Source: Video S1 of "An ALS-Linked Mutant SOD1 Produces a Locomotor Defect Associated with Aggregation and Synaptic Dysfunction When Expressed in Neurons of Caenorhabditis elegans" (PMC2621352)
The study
The authors made stable transgenic worms that express human SOD1, either wild-type or carrying the ALS-linked mutation G85R, in neurons from the pan-neuronal snb-1 promoter. They compare the behaviour, the neurons and the SOD1 protein of these strains.

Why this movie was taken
It illustrates the video-based crawling assay. Two day 2 adult hermaphrodites, one G85R-YFP and one WTSOD-YFP control, were put on a fresh plate with a lawn of OP50 E. coli and filmed together in one field. Green is fluorescence from the worms: SOD1-YFP fusion protein, plus the myo2::GFP marker injected when the strains were made. Crawling leaves visible tracks in the lawn, and some are already there in the first frame. There are no labels, clock or scale bar, and the paper does not say which worm is which. The assay used 30 s movies taken right after transfer; the real duration and frame interval of this file are not stated.

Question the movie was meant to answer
How does each of the two worms move on the bacterial lawn, and how do they compare?

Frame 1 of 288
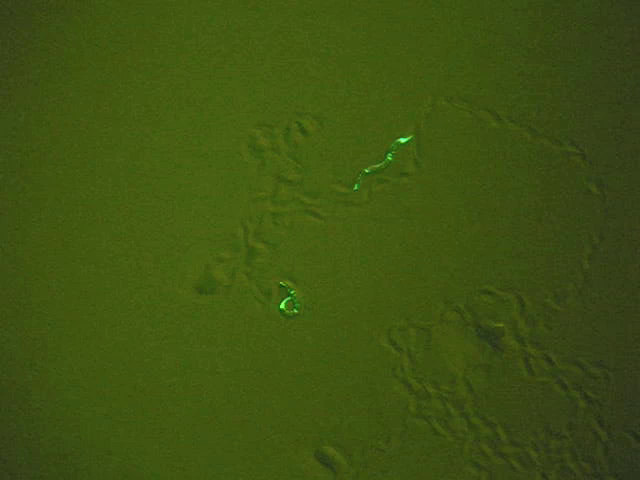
Two adult worms share a bacterial lawn, and their posture shows how their motor circuits are working. In C. elegans generally, cholinergic motor neurons contract body-wall muscle on one side while GABAergic motor neurons relax the opposite side. Stretch feedback helps pass each bend along the body, and the travelling wave pushes against the surface to drive the worm forward. Here the snb-1 promoter puts human SOD1-YFP into all these neurons, so the assay asks whether the G85R form, which is prone to misfolding, impairs that output compared with wild-type SOD1.

At this instant one worm is stretched out, with shallow alternating bends along its body, the posture of a crawling wave. Its brightest, tapered end is probably the head, where myo2::GFP in the pharynx adds to SOD1-YFP in the nerve ring. The other worm has curled its brighter end, probably also the head, into a tight loop, leaving the tail as a short hooked stalk. That could be a brief deep turn, such as healthy worms make, or a lasting failure to balance contraction between the two sides. A short sinuous furrow runs into the tip of the stalk, so this worm probably crawled head-first to its present place. The longer furrows cannot be assigned to either animal with certainty. One frame shows neither speed nor genotype; whether the loop opens and travels will be informative.

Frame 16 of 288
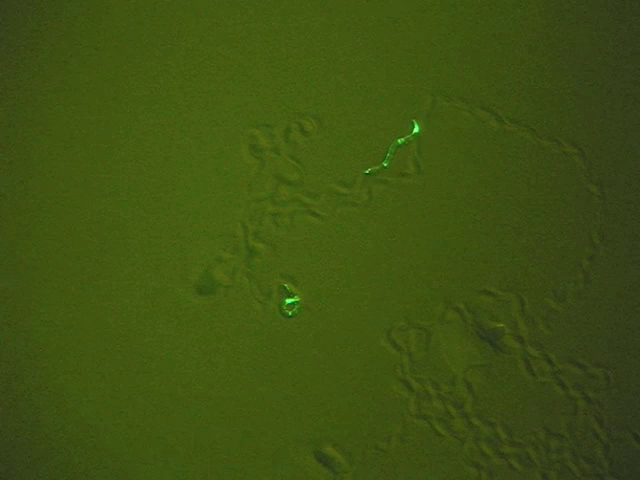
The stretched worm is crawling forward, so its motor circuit is passing bends from front to back and turning them into thrust. It advances by about a quarter of its body length with its brightest end leading, which supports that end being the head. The head swings sharply to one side, starting a new bend. The older bends stay nearly fixed on the lawn while the body slides through them and the tail follows, so they shift tailward along the animal with little slip.

The other worm also moves forward, but along its own curve. Its bright head sweeps across the loop until it meets the opposite flank, a bright spot in the middle of the body slides the same way round the loop by about a tenth of a body length, and the tail stalk is drawn in by slightly less. The loop itself keeps its place, so the whole body is sliding through a standing bend and paralysis is excluded. This slide is less than half as long as its neighbour's advance. It could be the closing phase of a normal deep turn or the slow crawl of a worm with impaired neuronal control, as expected for G85R; its release would distinguish them.

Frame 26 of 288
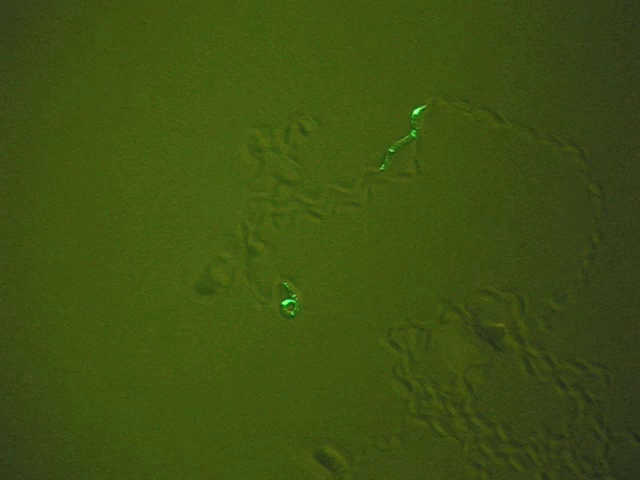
The crawling worm's head has reversed its bend, as expected when the head circuit alternates excitation between dorsal and ventral muscles. The head starts cocked to one side, straightens, then curves to the other, roughly half an undulation. The bend just behind it stays almost fixed on the lawn while the body slides through, so it now lies farther back along the animal. The tail follows by about a fifth of a body length, again with little slip, so muscle contraction is still being passed along the body and converted into thrust.

The coiled worm slips slightly backward round its loop. Its head withdraws from the flank it had reached and lies along the curve, while the mid-body spot moves back by about four hundredths of a body length and the tail stalk shifts slightly outward. The small forward gain is therefore partly undone by a movement shared along the body, probably a brief switch from forward to backward drive. In C. elegans generally these two directions use different motor rhythm generators (PMC5780044). Holding the coil while its neighbour reverses a head bend makes a fleeting turn somewhat less likely, but a slow one remains possible. G85R is the tentative candidate for this worm.

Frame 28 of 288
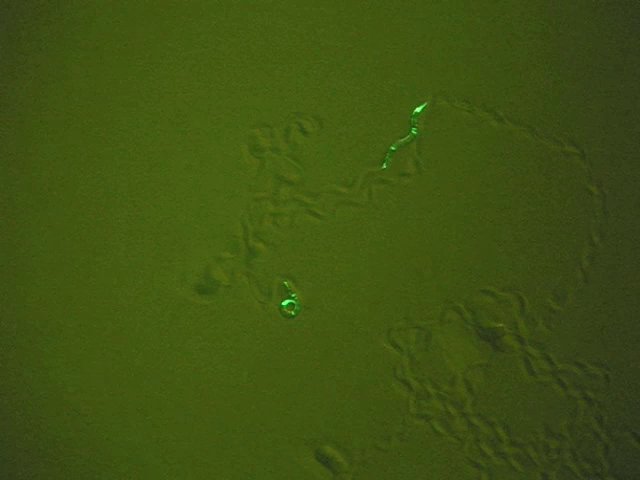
The crawling worm continues its forward wave. Its head and tail both advance by roughly a twentieth of a body length over this very short interval, while the mid-body bends hold their places on the lawn as the body slides through them. Front and rear moving together means thrust is still being shared along the whole body. The head tip swings slightly back toward the line of travel, so its bend is easing a little. Probably the head motor neurons are shifting drive between the two muscle sides, but this step is too small to show a new reversal. The tip is also close to a sharp corner in an older furrow that runs beside the animal, and whether it will follow that furrow round is not yet clear.

The coiled worm shows no clear change: the loop stays closed and the tail stalk stays put. So brief an interval adds little to the choice between a slow deep turn and a lasting motor defect, and the G85R assignment remains tentative.

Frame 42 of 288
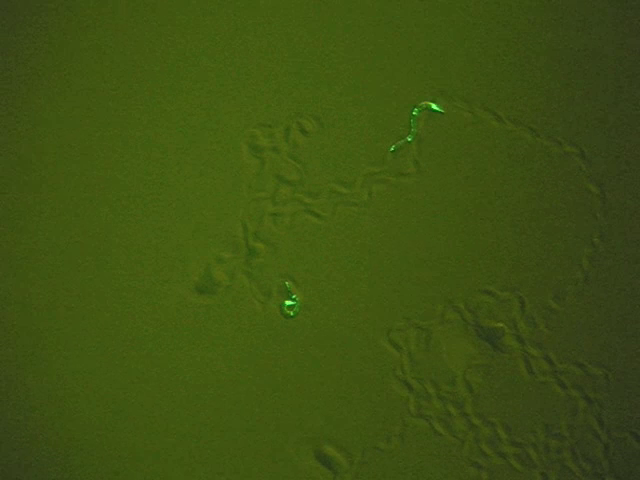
The crawling worm makes a deep new head bend and keeps its forward wave running. The head swings steadily through roughly a right angle, so head muscles on the inner side are probably shortening as the opposite side relaxes. The neck then slides around this bend, and the tail follows by about a quarter body length, so the older bends lie farther back along the animal. The turn takes the head round the same side as the corner of the older furrow. It could be steering along the furrow, but an ordinary undulation would look the same so far.

The coiled worm pauses, then starts forward again. Its head first holds along the loop's curve and then points across the interior once more, while the mid-body spot barely moves until late, when it slides forward by a few hundredths of a body length. Head and mid-body again move in the same direction, so the head is not acting alone, but the drive is weak and the loop stays closed. A long deep turn remains possible, and G85R remains the tentative assignment.

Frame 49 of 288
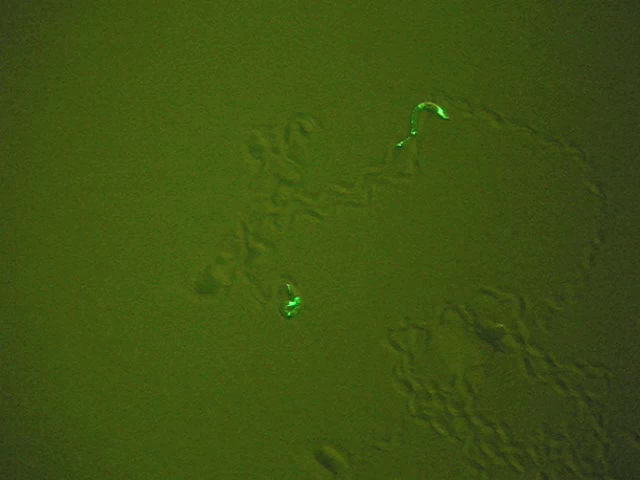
The crawling worm deepens its head bend while its forward wave continues. The head keeps curling toward the same side, so the neck now forms a pronounced hook, and the tail follows by about a tenth of a body length. The mid-body bend holds its place on the lawn as the body slides through it. At the end the nose tip flicks slightly outward, which may mark the head motor neurons beginning to switch drive to the opposite muscles, though it is too small to call a reversal. The head has turned more sharply than the corner of the older furrow and points away from it, so steering along that furrow is less likely, and ordinary undulation fits better.

The coiled worm's head begins to cross its own body. The bright end pushes from the loop's interior over or under the opposite flank, making the central gap harder to see. The mid-body spot slides forward round the loop and the tail tip is drawn in, both by about a twentieth of a body length. The whole animal is therefore moving forward along its coil, with the loop as a standing bend. In wild-type worms a turn in which the head completely crosses the body is called a delta turn (PMC5030097), so this may be a slow version of one instead of a locked contraction.

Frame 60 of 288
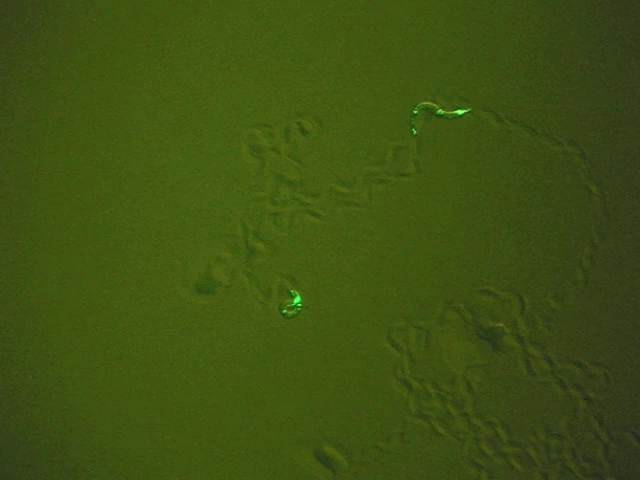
The crawling worm completes the head reversal that its nose flick only hinted at, so that flick was probably the start of the switch in muscle drive. The head uncurls from its hook and bends slightly the other way, while the bend behind it stays nearly fixed on the lawn and comes to lie in the mid-body. Head and tail each advance by about a quarter of a body length, and the tail slides out of the last posterior bend. The head now points back toward the older furrow, so following it remains possible.

The coiled worm completes its crossing. The bright head passes the flank and emerges outside the loop beside the tail, while the tail stalk is drawn in and leaves a groove where it lay. The mid-body spot slides round to the far side of the loop, by about a twelfth of a body length, and the central gap reappears. Head, mid-body and tail are therefore all moving forward along one curved path, as expected if muscle drive is coordinated along the body. The worm is crawling, but at less than half its neighbour's rate, and the deep turn is being released slowly. Slow output would fit G85R, still tentatively.

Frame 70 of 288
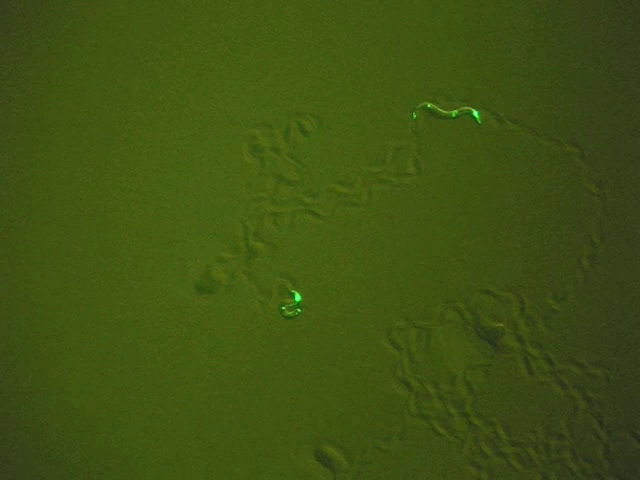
The crawling worm starts the next half-cycle of its undulation, so its head circuit is still alternating drive between the two muscle sides. The head swings steadily from slightly one way to a clear bend the other way, and a new bend forms at the neck behind it. The tail follows by about a fifth of a body length. The rear bend stays nearly fixed on the lawn while a bright spot in the mid-body, carried along with the animal, slides forward, again showing thrust with little slip. The head now points beside the old furrow instead of along it, so ordinary undulation can explain its changing alignment and following remains unproven.

The coiled worm keeps sliding forward along its curve. Its head now lies fully outside the loop, the tail has been drawn out of sight along the body, and an empty groove marks where the tail stalk lay. The mid-body spot and a second spot nearer the tail both move the same way round the loop, by about a fifteenth of a body length. The sharp bend that held the head at the start now holds the mid-body, without having moved on the lawn. A bend has therefore been relayed tailward with little slip, as in the neighbour, only more slowly. Slow but ordered output is compatible with G85R.

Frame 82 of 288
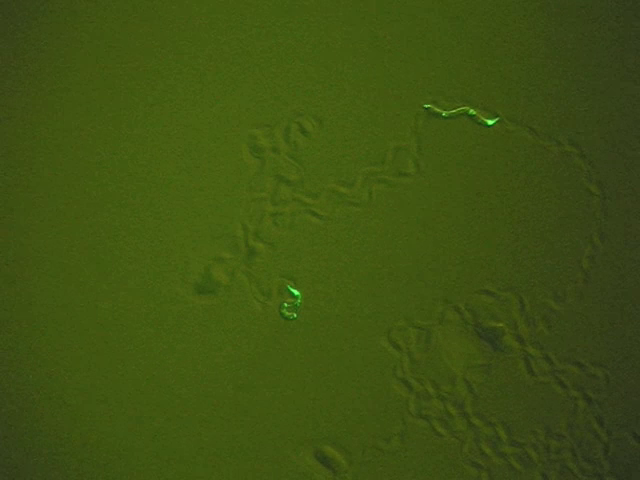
The crawling worm completes another head reversal, so its motor circuit keeps alternating the two muscle sides while relaying older bends backward. The head swings from one side, through the line of travel, to the other, leaving a fresh bend at the neck. The tail slides out of its hook and straightens, advancing by about a fifth of a body length. The head now meets the old furrow again, but this swing is also what ordinary undulation would produce.

The coiled worm opens out of its turn at the head end. The bright head first hooks, then straightens and extends away from the loop, turning the body into a tight S. The mid-body and rear spots slide forward round the loop together, by nearly a tenth of a body length, so the head's extension is matched farther back. The loop keeps its place because the body is passing through it. Head muscles can therefore release one bend while the rest of the body maintains thrust, and the deep turn is resolving. It does so slowly, which still fits G85R but is not proof of it.

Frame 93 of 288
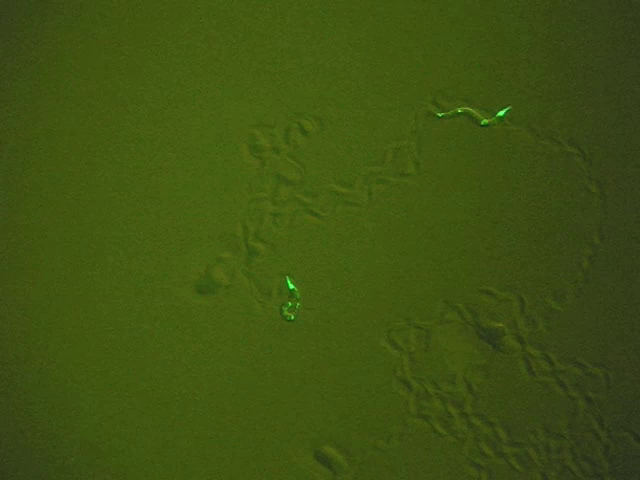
The crawling worm starts another head bend, so its motor circuit keeps alternating drive between the two muscle sides. The head swings from near the line of travel into a clear bend to one side, while the neck bend behind it deepens but stays nearly fixed on the lawn. A bright spot on the body slides into that bend and the tail follows by about a fifth of a body length, again showing thrust with little slip. Because the head leaves the old furrow it had just met, ordinary undulation still explains its course better than following.

The coiled worm straightens and extends its head by roughly a tenth of a body length, and its body follows. The mid-body spot reaches the top of the loop and the rear spot passes the bottom, each sliding forward by about a twentieth of a body length. The far side of the loop stays in place as a standing bend. The anterior reach is therefore real forward crawling shared along the animal, probably by a complete but slow wave. At about a third of its neighbour's rate, it fits reduced motor drive, tentatively from G85R.

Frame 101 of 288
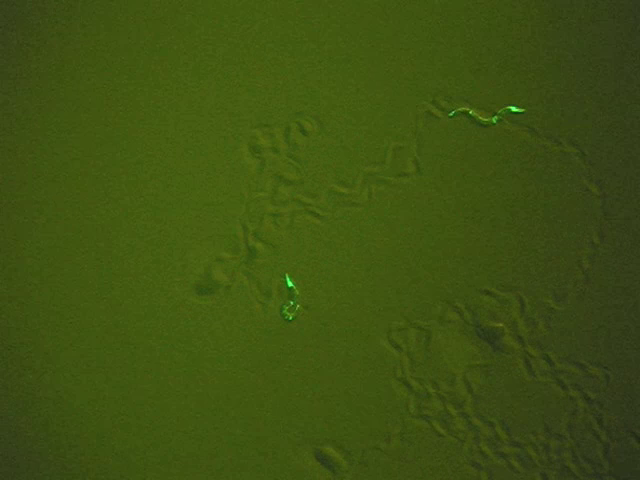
The crawling worm carries its undulation into the next half-cycle, with its head circuit switching drive back to the other muscle side. The head, which was cocked well off the line of travel, bends steadily back toward it, leaving a fresh bend at the neck. Head and tail both advance by roughly a sixth of a body length. The bright spot that sat at the mid-body bend slides forward through it while the bend itself stays nearly fixed on the lawn, so the wave is still being converted into thrust with little slip. The worm now runs beside the old furrow, not in it, further weakening the idea that it is following the track.

The coiled worm's forward slide runs down. The head extends only marginally, and the mid-body and rear spots creep forward by only about three hundredths of a body length before they stop too. Front and rear slow together, so the stall is a loss of forward drive in the whole animal, not a head leaving its body behind. That could be weak motor output or a change in the commands that select forward movement; the movie does not show which.

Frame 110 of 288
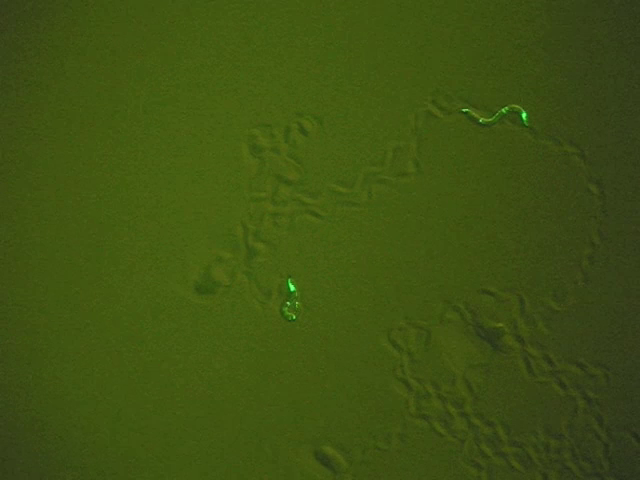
The crawling worm continues into the next half-cycle, its head muscles probably shortening on the inner side while the opposite side relaxes. The head swings progressively from near the line of travel to almost a right angle across it, leaving a rounded bend at the neck. The tail advances by about a sixth of a body length, and a bright body spot climbs out of the mid-body bend, which itself barely moves on the lawn. The relayed wave is therefore still giving thrust with little slip. The head again reaches the old furrow, so following is not excluded, although a regular head swing would also bring it there.

The coiled worm changes direction and begins to crawl slowly backward. Its head withdraws, and the mid-body and rear spots retrace their paths round the loop, each by about a twentieth of a body length. The loop keeps its place on the lawn, so the body is sliding back through the same bends. A retreat shared from head to rear means posterior muscles are taking part. Probably the circuit has switched from forward to backward drive, which costs this worm part of the distance it had gained; frequent switching would be one way for G85R to reduce progress.

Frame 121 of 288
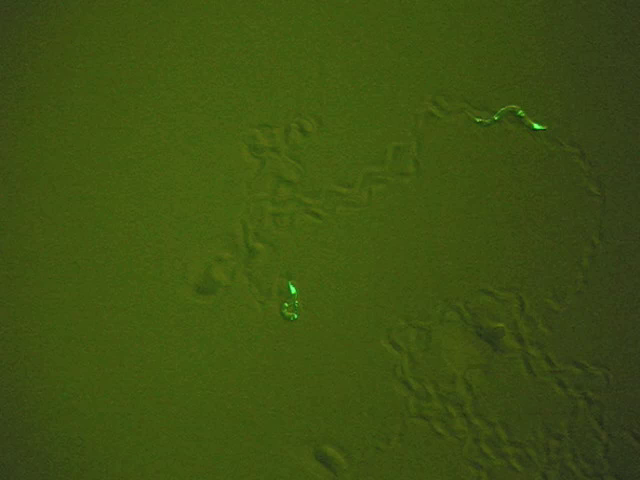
The crawling worm completes another head reversal, so its head circuit has again switched drive between the two muscle sides while the body keeps relaying older bends. The head, which lay almost at right angles to the line of travel, swings forward quickly at first, its tip briefly turned the other way, and then straightens as it pushes ahead. The neck bend stays nearly fixed on the lawn as a bright body spot slides over its crest and down the far side, and the tail follows by about a fifth of a body length. The head passes along the old furrow without lying in it, so following remains unproven.

The coiled worm continues backward, but more slowly. Its head withdraws by a few hundredths of a body length, leaving a faint imprint ahead of it, and the mid-body and rear spots move back by a similar amount. The bends stay in place on the lawn, so this is a weak backward crawl with little slip. It shows that head and posterior remain coordinated in reverse as well as forward. What this worm lacks is speed and persistence in one direction, which fits G85R without proving it.

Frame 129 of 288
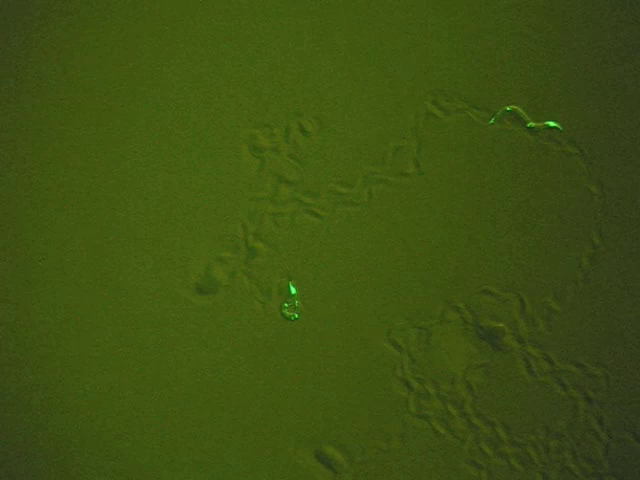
The crawling worm completes another head swing, so its head motor neurons have again switched drive between the two muscle sides while the body keeps relaying older bends. The head tip first bends slightly to one side, then straightens, and finally turns back to the opposite side, leaving a fresh bend behind the head. The mid-body crest stays nearly fixed on the lawn as a bright body spot slides down its front slope into the next trough. The tail follows by about a sixth of a body length, so the wave still gives thrust with little slip. The head now runs beside the old furrow with its tip turned toward it, which fits either loose following or an ordinary swing.

The coiled worm hardly changes. Its head has stopped withdrawing, and the spots along its body slow to a near standstill at the same time. The short backward crawl has therefore run out along the whole animal. The pause shows weak or undecided drive but adds nothing about genotype; G85R remains tentative.

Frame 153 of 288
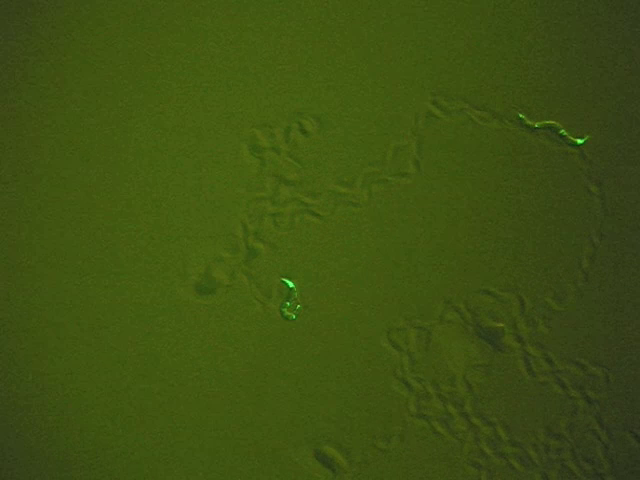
The crawling worm runs through another head cycle while its motor circuit keeps relaying bends tailward. The head first curves steeply to one side, then straightens, and finally flicks its tip to the other side. The tail climbs over the crest that lay at the mid-body and straightens behind it, and the animal gains roughly four-tenths of a body length. That crest held its place on the lawn as the body slid through, so thrust still comes with little slip. The worm stays within about a quarter of a body length of the old furrow, but its head tip now turns off it, so following remains unproven.

The coiled worm's pause ends with a new head bend and a restart of forward movement. Its head stays nearly straight at first, then hooks to one side and reaches slightly forward, drawing the neck into a smoother S. As it does so the mid-body and rear spots begin sliding forward by about a twentieth of a body length, and the tapered tail separates from the neck beside which it had lain. The loop's bends stay fixed as the body passes. A head bend and renewed travel along the body therefore start almost together, which suggests that this worm's wave, though slow, is still connected from head to tail.

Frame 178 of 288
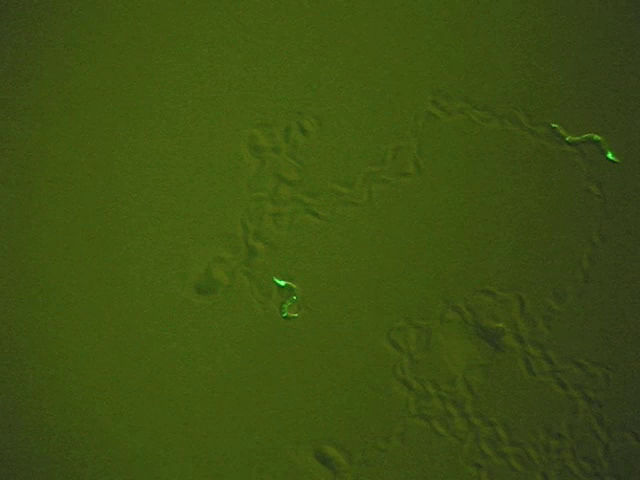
The crawling worm completes another head swing and keeps relaying its bends tailward, gaining about two-fifths of a body length. The head straightens, curls steeply to the other side, then turns its tip slightly back out as the next reversal begins. The new bend passes into the neck while the tail slides through the old ones with little slip. The head is now well outside the old furrow where that furrow turns, so close following looks unlikely.

The coiled worm makes a longer forward slide. Its head bends until it lies almost across the neck, then eases slightly, reaching about a tenth of a body length sideways. Meanwhile the mid-body spot, the rear spot and the tail tip all move forward by about a seventh of a body length. The tail is pulled down out of the loop along the groove left by its own body, so the closed loop becomes a tight S. The sharp bend first occupied by the head now holds the rear of the animal, still in the same place on the lawn. Bends are therefore relayed all the way tailward. The worm's output is slow, about a third of its neighbour's, but ordered.

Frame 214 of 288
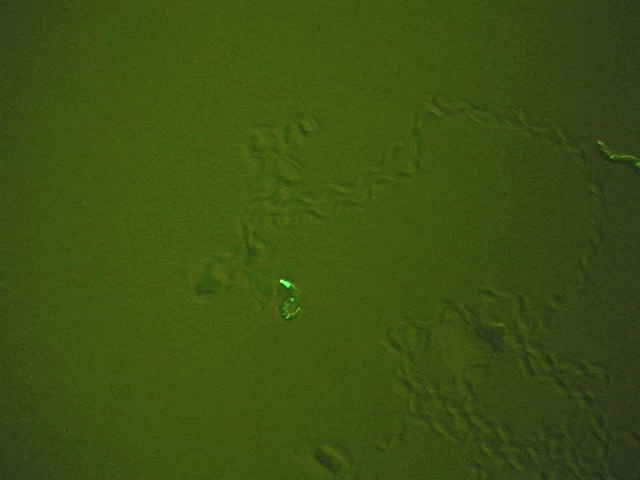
The crawling worm keeps turning its bends into steady thrust until it begins to crawl out of the field. Its head cocks to one side, then extends and crosses the field edge midway through the interval. After that, only the posterior can be judged. The tail slides through a crest that stays nearly fixed on the lawn and gains roughly two-thirds of a body length without an obvious pause. The worm leaves the old furrow where it curves away, so this stretch was not close following.

The coiled worm reverses direction again. For most of the interval it slides backward along its own curve: the head withdraws, the mid-body and rear spots retreat by about a twelfth of a body length, and the tail pushes back up along the groove it had just left, so the S closes toward a loop. Late in the interval all three points begin to move forward again. The muscles of front and rear are therefore acting in step, in both directions. Progress is lost because forward drive is not sustained, probably through unstable switching between forward and backward circuits or weak motor output. The contrast with a neighbour that never reverses favours G85R for this worm, though one animal cannot establish genotype.

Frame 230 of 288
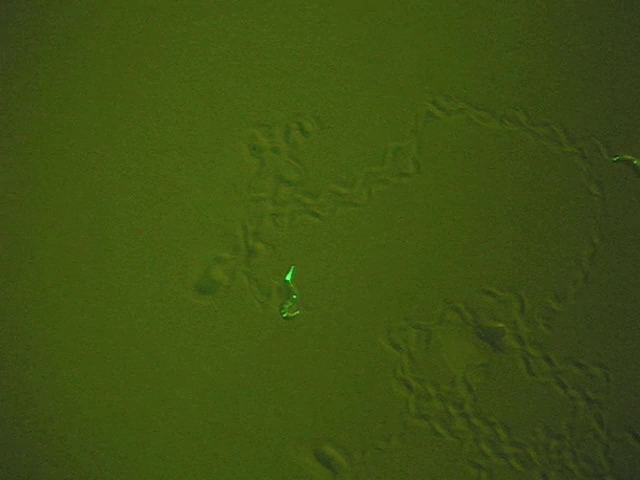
The slower worm's head makes its clearest full swing yet, so its head motor circuit can still switch drive between the two muscle sides. After a near-still start, the head sweeps through roughly a right angle, curves slightly to the other side and then straightens as it reaches forward. The swing takes about as long as one of its neighbour's head reversals, so slow head muscles alone are an unlikely cause of its slow travel. The neck straightens, and the mid-body, rear and tail tip all slide forward by about a twentieth of a body length while the posterior hook keeps its place on the lawn. The swing is thus accompanied by real, shared forward movement, but its neighbour gains several times as much in the same time. A gap between head-swing speed and body speed points to a weak or slow body wave, tentatively G85R, though weak muscle output remains possible.

The crawling worm's tail keeps following its body out of the field, advancing by roughly a quarter of a body length and leaving a fresh groove. Its visible posterior bends stay nearly fixed on the lawn, so propulsion continues although its head cannot be judged.

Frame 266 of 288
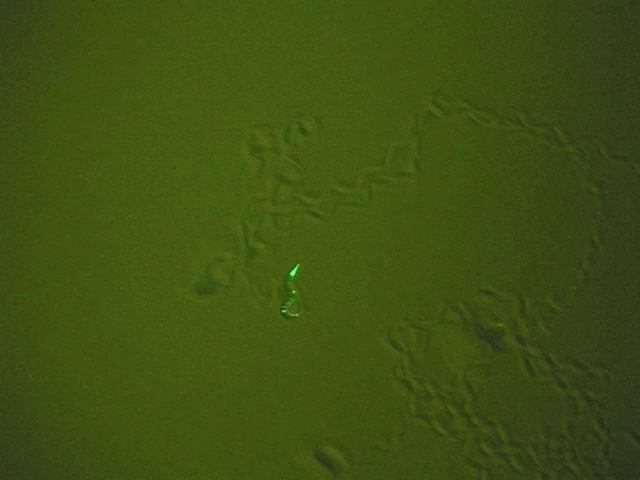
The crawling worm finishes leaving the field, so its propulsive wave stayed effective for as long as the animal could be followed. Its tail slips out during the first half of the interval without an obvious stop, leaving a wavy groove where its bends pressed against the lawn.

The slower worm also gains a little ground before it stalls. Its head briefly hooks its tip to one side and straightens quickly, while the mid-body spot, the rear spot and the tail tip move forward by about a twentieth of a body length. The tail hook opens as the tail is drawn through it. All of them then hold nearly still together, with the head at its new angle. The rear bend stays in the same place on the lawn while a more posterior part of the body enters it, which is relay with little slip, but the advance soon stops. Probably the motor circuit cannot sustain its rhythm, or the muscles it drives are weak. The lasting contrast supports the G85R assignment without proving it.

